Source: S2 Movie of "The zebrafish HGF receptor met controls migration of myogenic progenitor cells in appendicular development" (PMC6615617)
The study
The authors use CRISPR/Cas9 to make zebrafish carrying a mutation in met, the gene for the hepatocyte growth factor receptor, and examine its role in migratory muscle progenitor cells, which leave the somites and give rise to muscles including those of the paired fins.

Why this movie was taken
It is part of the first description of the mutant line and looks at fin movement in a living animal. It shows a met-/- embryo at 3 days post fertilization (dpf); the mutant allele described (met umu7) is a 2 bp deletion in exon 2 that causes a frameshift and an early stop codon. A companion file, S1 Movie, shows met+/+ at the same age. There is a single panel, with one animal visible against a dark background in the first and last frames. No fluorescent marker is named for this movie, so colours should not be read as a reporter. The fins concerned are the pectoral fins. Frame interval, playback speed, scale, and whether the animal was sedated or held are not stated; no clock or scale bar is visible in the frames supplied.

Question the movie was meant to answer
How do the pectoral fins of a met-/- embryo move, if at all, at 3 dpf?

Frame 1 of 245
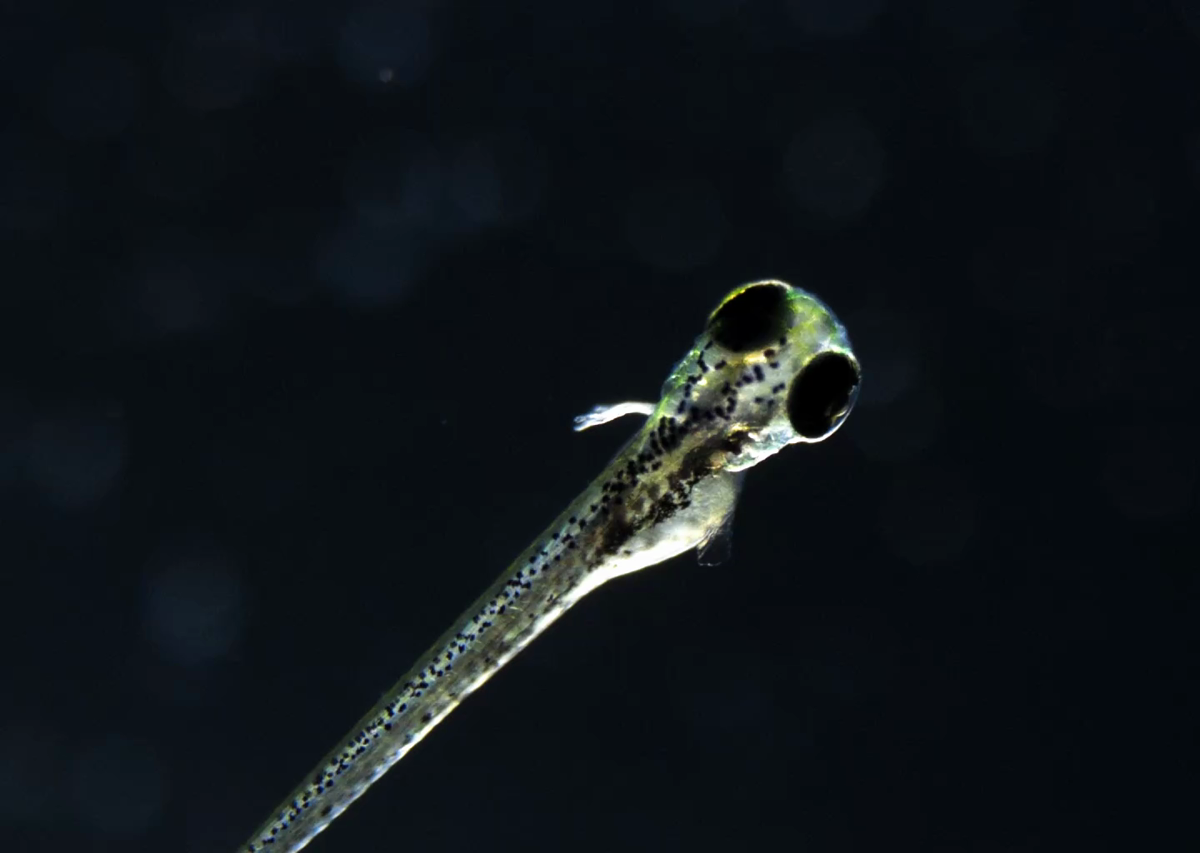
The pectoral fin of a 3 dpf zebrafish is built from two cell sources. Lateral plate mesoderm makes the bud and its skeletal disc, with ectoderm covering it and forming the outer fold. The muscle comes from elsewhere: in work on normal embryos, progenitors leave the anterior somites, migrate into the bud, and form opposing abductor and adductor sheets that motor axons drive to swing the fin out and back. Met, the receptor tyrosine kinase for HGF, is thought to let these progenitors detach and follow HGF made along their route. Trunk muscle differentiates within the somites and needs no such journey, so it offers a built-in comparison. The experiment asks whether fins lacking functional Met can still be moved.

In this met-/- embryo, fin outgrowth has taken place: one fin stands out from the flank behind the head, its outer fold crumpled, and a thin, transparent fold beside the yolk is probably the other. The straight trunk, pigmented eyes, patterned melanophores and remaining yolk argue against gross developmental failure. Fin muscle cannot be resolved without a marker, and an extended fin could be actively held or passively splayed, so this single frame cannot yet tell us whether the fins move.

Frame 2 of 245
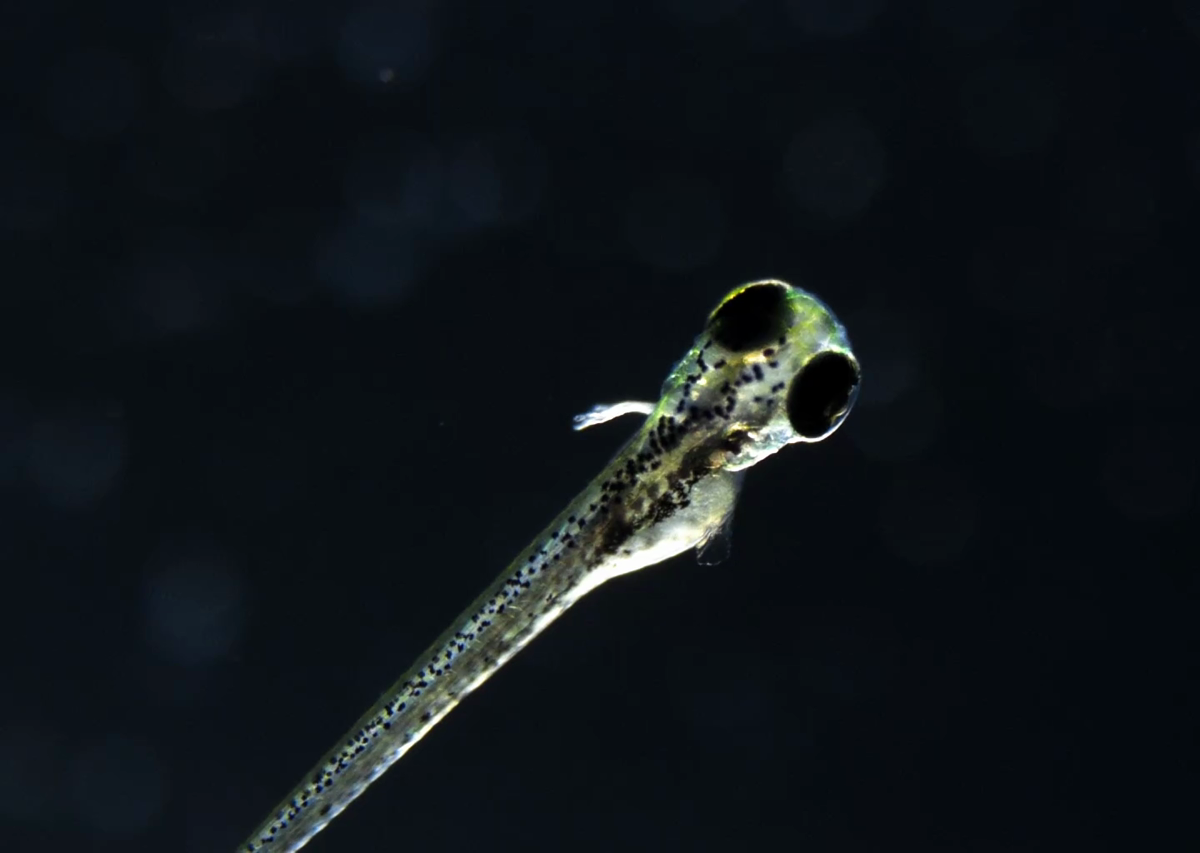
The embryo holds its posture across this single frame step: the extended fin keeps its angle to the flank and its crumpled outer fold, the probable second fin stays beside the yolk, and the trunk stays straight. Any difference at the fin margins is too small to count as a stroke.

This stillness says little about muscle yet. Larval fins beat in bouts, often together with trunk bending during slow swimming, so a normally muscled fin could also rest for one frame, and the frame interval is unknown. The trunk, whose muscle forms without migration, is equally quiet, so nothing here separates fins that cannot contract from an animal that is not sending motor commands, or one that is sedated. The informative moment would be trunk or other body movement while the fins stay passive, or a fin changing its angle relative to the body.

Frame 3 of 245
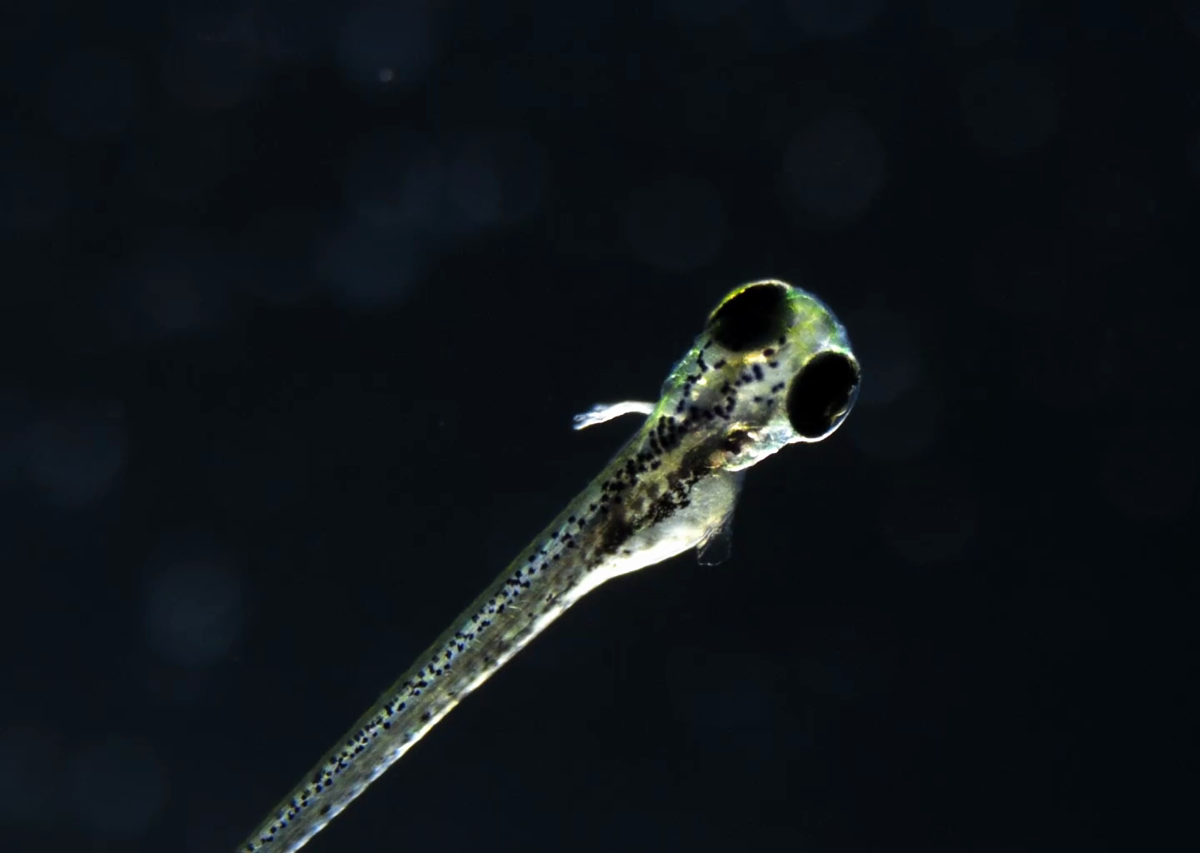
The embryo stays at rest through this step too: the extended fin keeps its angle at the shoulder and its crumpled outer fold, the fold beside the yolk holds its position, and the trunk remains straight. No fin stroke, trunk bend or body displacement is visible.

With fins and trunk both quiet, the comparison between muscle that depends on migrating progenitors and muscle that forms in the somites is still untested. The motionless fin fits a fin lacking working muscle, but equally an intact fin between bouts or a sedated animal, and three frames at an unknown interval may cover only a fraction of a second.

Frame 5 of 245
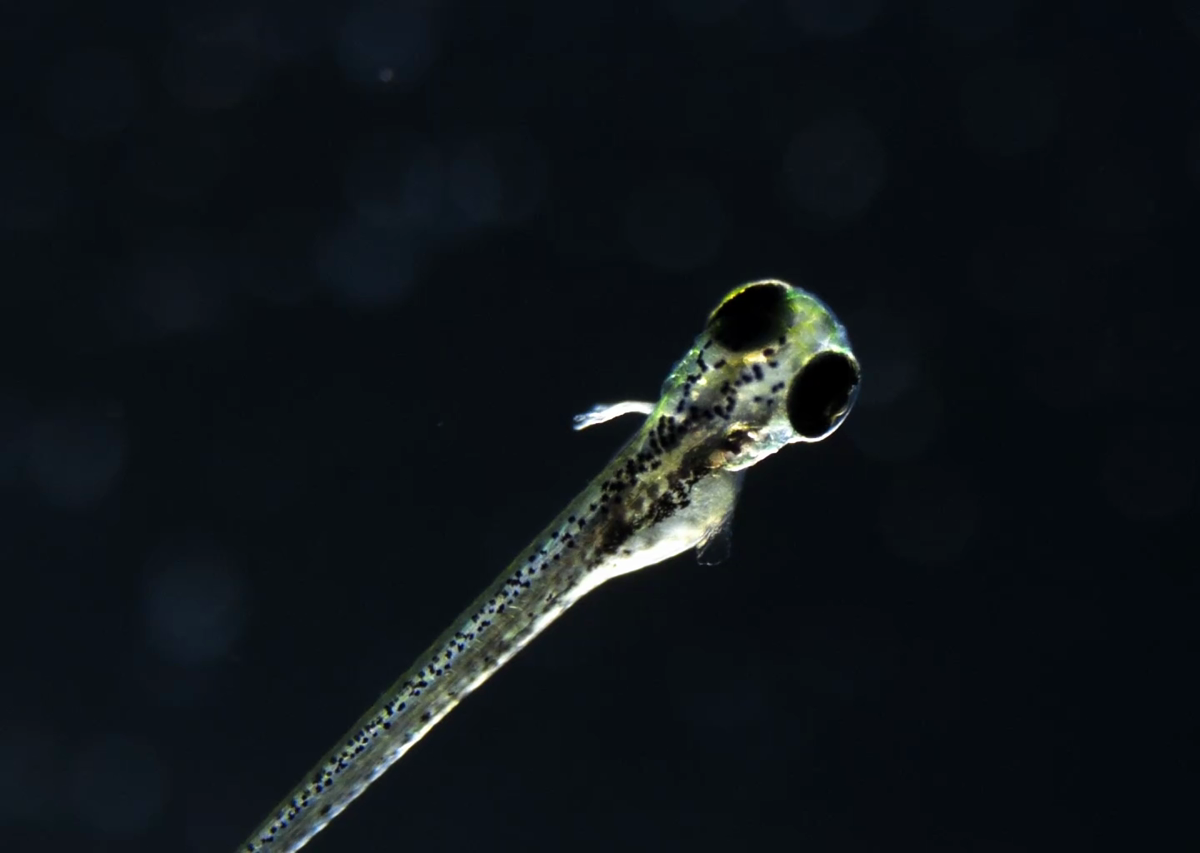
The embryo remains at rest through frames 4 and 5: the extended pectoral fin keeps its shoulder angle and crumpled outer fold, the probable second fin stays beside the yolk, and the trunk does not bend. The intervening frame matches both ends, so there is no sign of a quick stroke out and back within this interval, although one shorter than the unknown frame spacing could be missed.

The steady extended posture does not by itself show muscle activity. Tonic abductor contraction could hold the fin out, but so could the passive stiffness of its skeletal disc and folds, with no muscle pulling. Because the somite-derived trunk muscle is also silent, there is still no evidence that the animal is issuing motor commands, and the effect of losing Met on fin movement remains undecided.

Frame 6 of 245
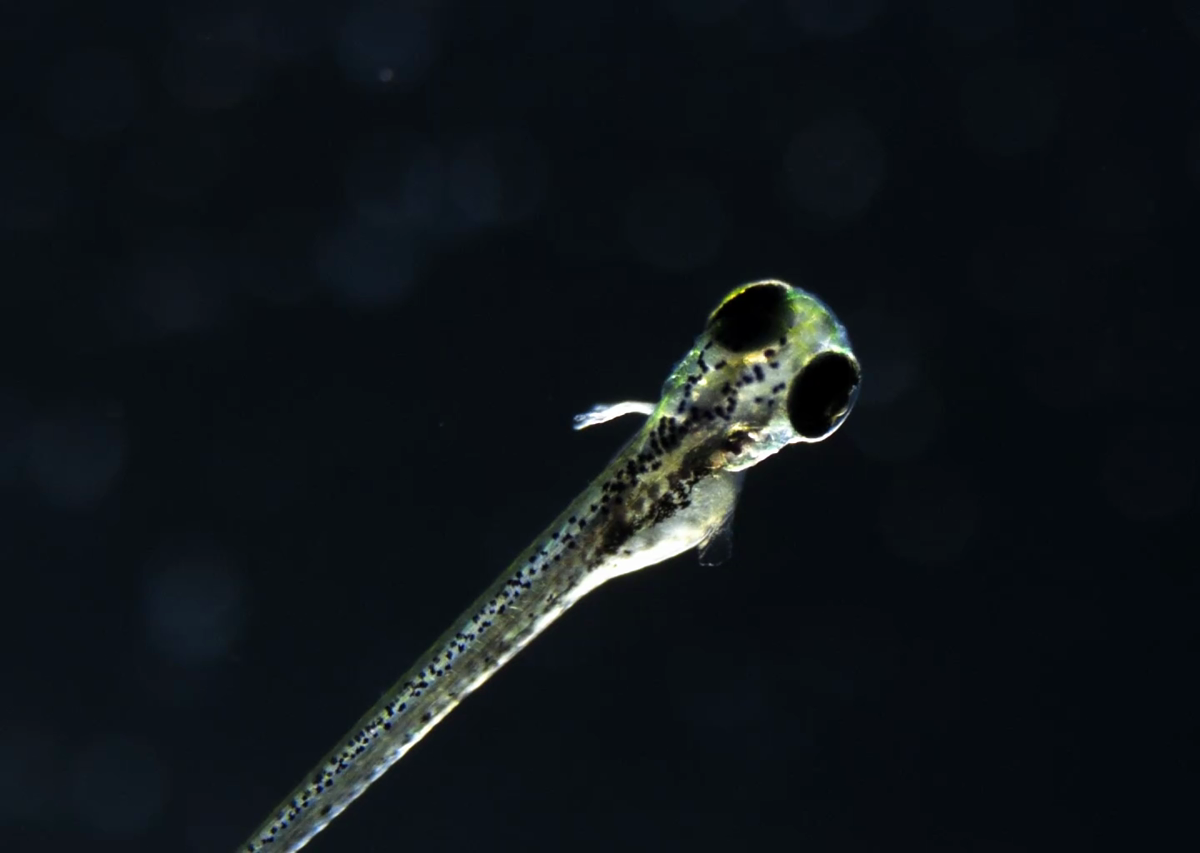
The met-/- embryo is still at rest: the extended pectoral fin keeps its shoulder angle and the same bend along its length, the probable second fin hangs unchanged beside the yolk, and the trunk stays straight. Neither fin shows a stroke, and no trunk bend appears that could reveal a motor command.

One more quiet frame adds little. Fin muscle that is absent, intact muscle between bouts, and a sedated animal all still predict this stillness. The effect of losing Met on fin movement remains open until the body moves or a fin changes its angle to the flank.

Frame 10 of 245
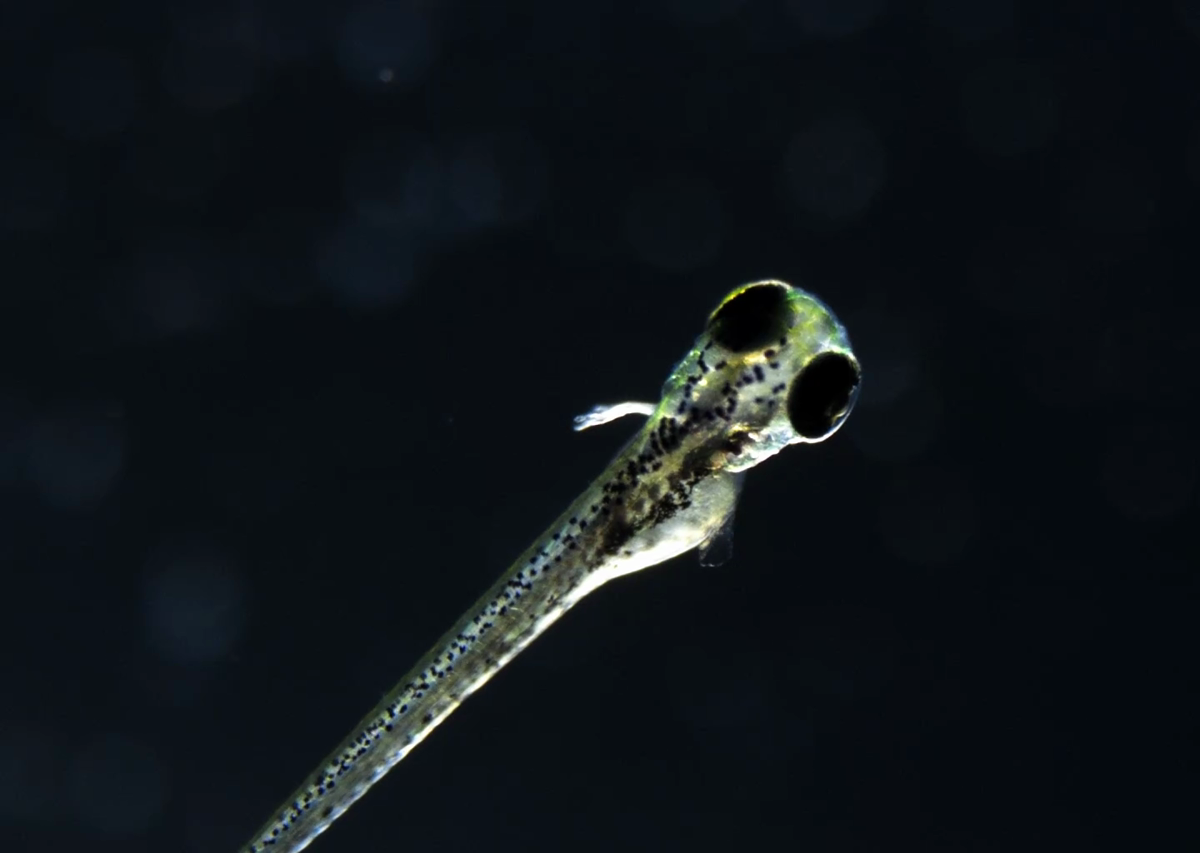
The embryo stays at rest from frame 6 to frame 10. The extended pectoral fin keeps its shoulder angle and crumpled outer fold in every intervening frame, the probable second fin remains beside the yolk, and the trunk does not bend. Neither fin shows a partial stroke, and they show no alternating movement of the kind that accompanies slow swimming in normal larvae.

The two fins look different, but this need not mean that muscle is pulling on one side only. The animal lies partly rolled, with the yolk showing on one flank, so the fins are seen from different angles and one may rest differently against its surroundings. With somite-derived trunk muscle also silent, the stillness cannot be assigned to missing fin muscle rather than to an absence of motor drive.

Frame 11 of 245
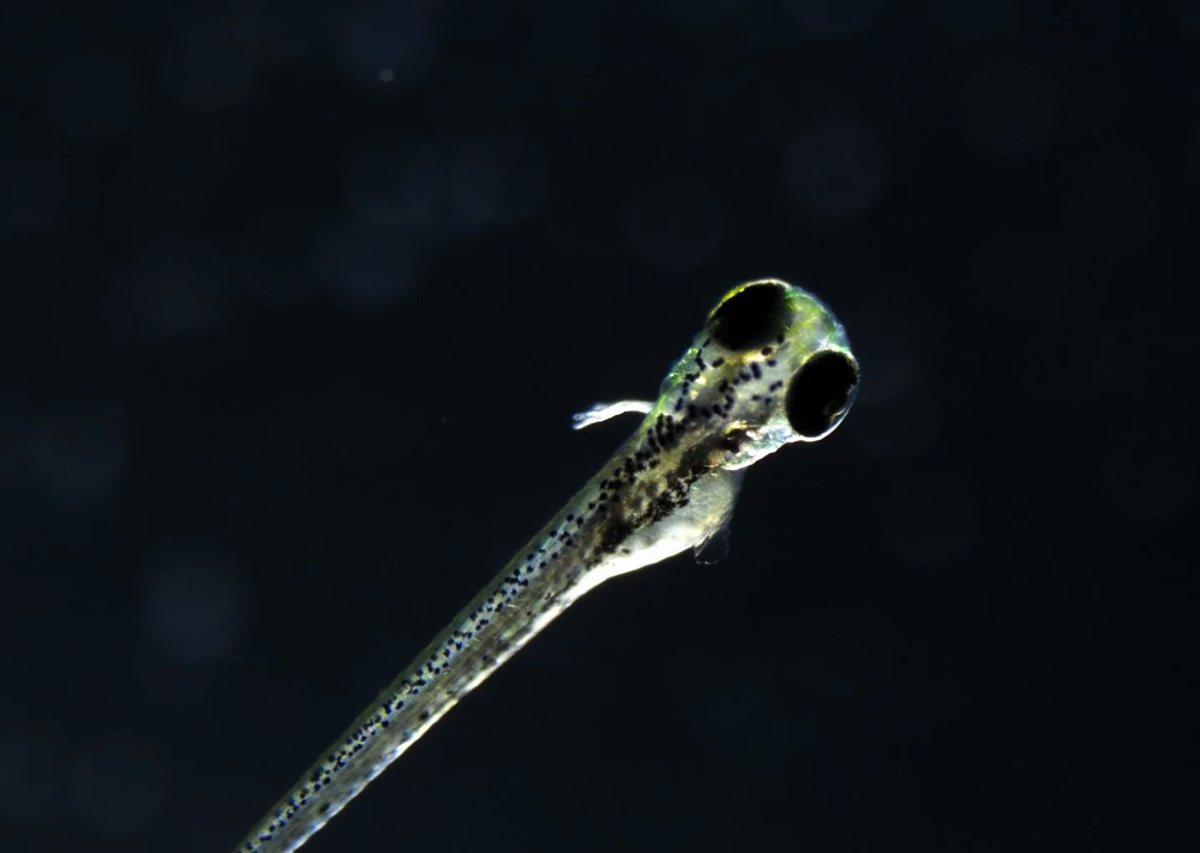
The embryo shifts very slightly as a whole, its largest displacement so far but only about 3% of an eye length, while the extended pectoral fin keeps its shoulder angle and bend along its length. Head, fin, yolk and trunk all move the same way, and the visible trunk moves a little more than the head without clearly bending. The thin fold beside the yolk travels with the body, and any change in its outline is too slight to count as a stroke.

This is not yet the informative test. A small particle off the flank also moves, but it has been jittering by as much or more in earlier frames while the animal stayed still, so it says little about what moved the body. The distant particle does not shift, which argues against the dish being moved. Slight water movement or a weak push from the tail, outside the field, could each nudge the animal; only the second would mean that somite-derived muscle is active while the fins stay passive.

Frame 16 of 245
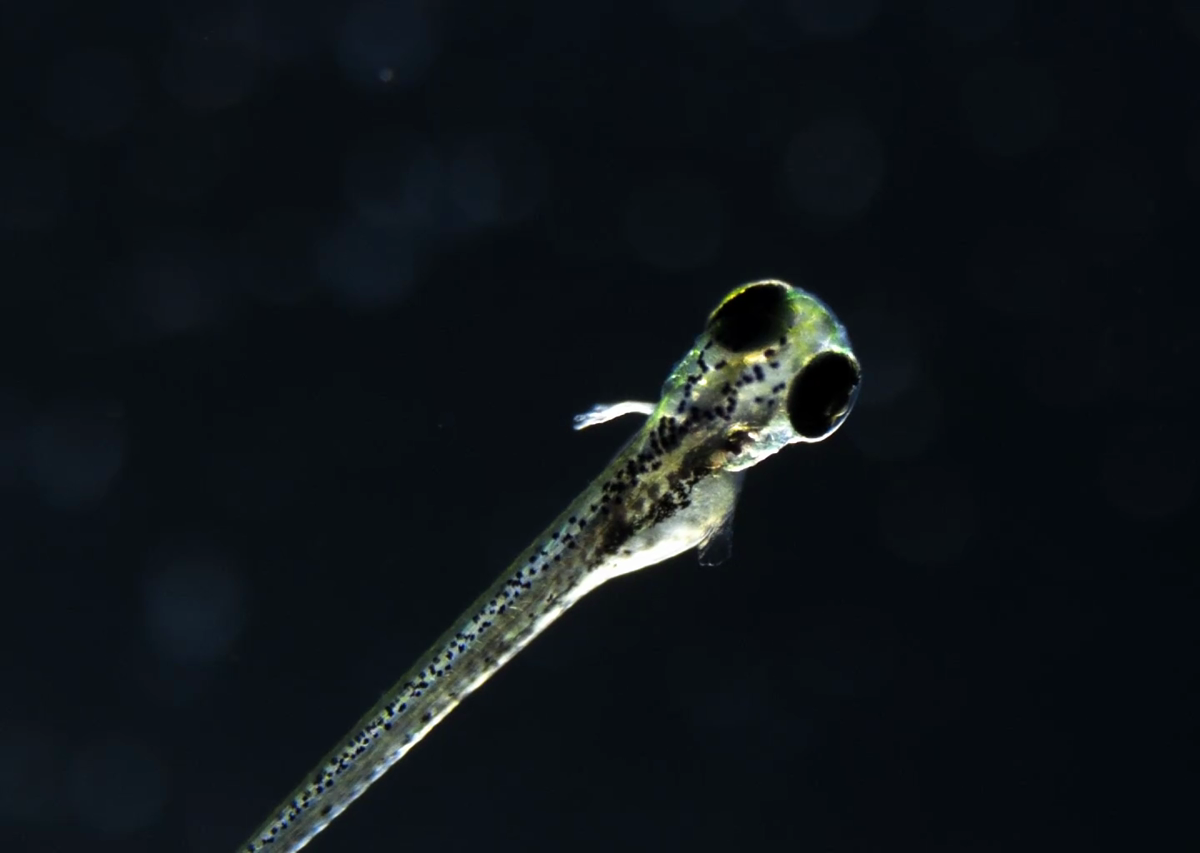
The embryo shows no swimming bout after its small displacement. The nudge simply reverses: the head and trunk are still offset at frame 12, are back where they started by frame 13, and stay there to frame 16. The extended pectoral fin is carried along with its shoulder angle and bend unchanged, and the thin fold beside the yolk follows the body without a stroke.

A return to exactly the same place suggests a body that is held or rests on something and springs back, rather than a free animal drifting. In larval zebrafish, a tail beat normally sends alternating bends along the trunk, and no bend develops here. A single weak push from the tail, outside the field, cannot be excluded. Without clear activity in somite-derived trunk muscle, the passive fins still do not distinguish missing fin muscle from absent motor drive.

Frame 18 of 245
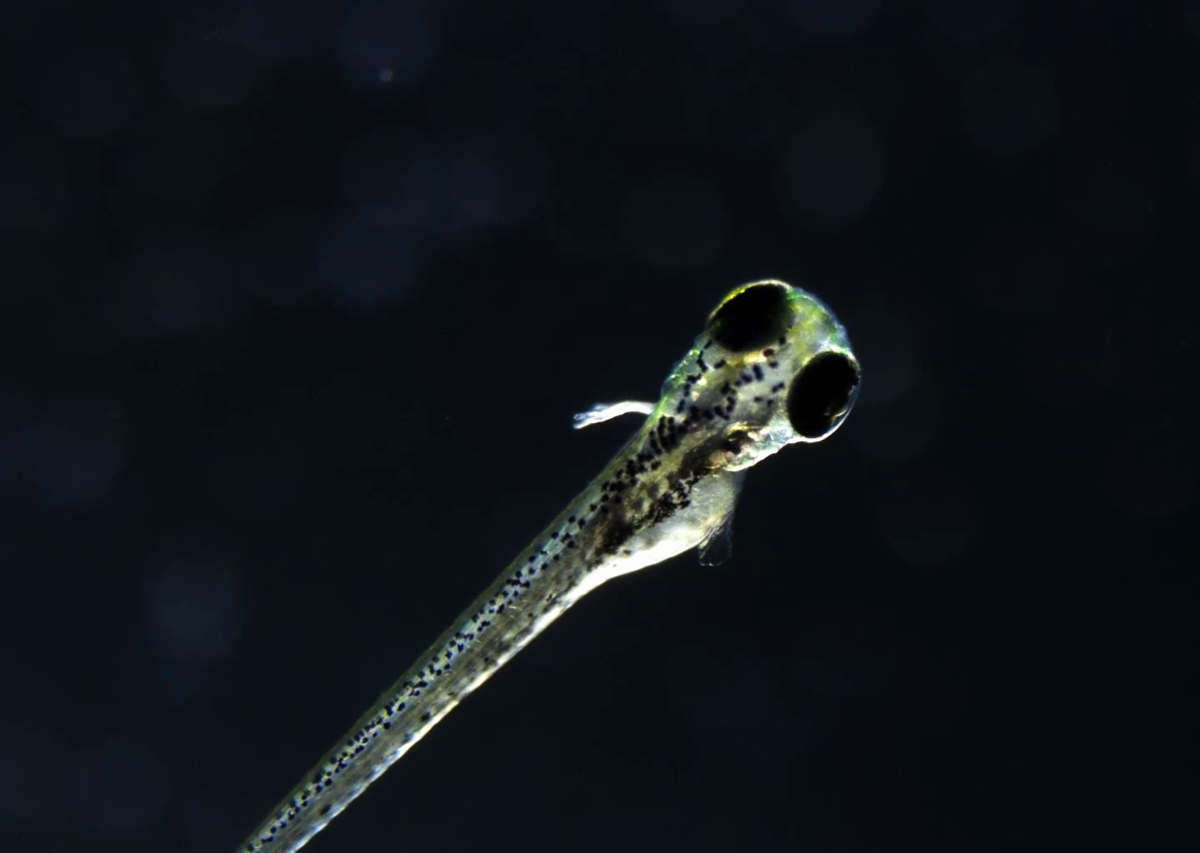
The embryo stays at rest. Over frames 16 to 18 the extended pectoral fin keeps its shoulder angle and bend, the thin fold beside the yolk keeps its outline, and the trunk stays straight, with any body shift under 1% of an eye length or so. No tail beat has developed, which weakens the idea that the earlier nudge was the start of swimming.

A tiny particle off the flank slides headward, roughly parallel to the trunk, while the animal holds its place, so the water there is probably still stirring slightly. That stirring does not visibly bend or move the extended fin. Neither fin shows a stroke, and because the somite-derived trunk muscle is also quiet, the movie still does not test whether the fins can move when the animal is active.

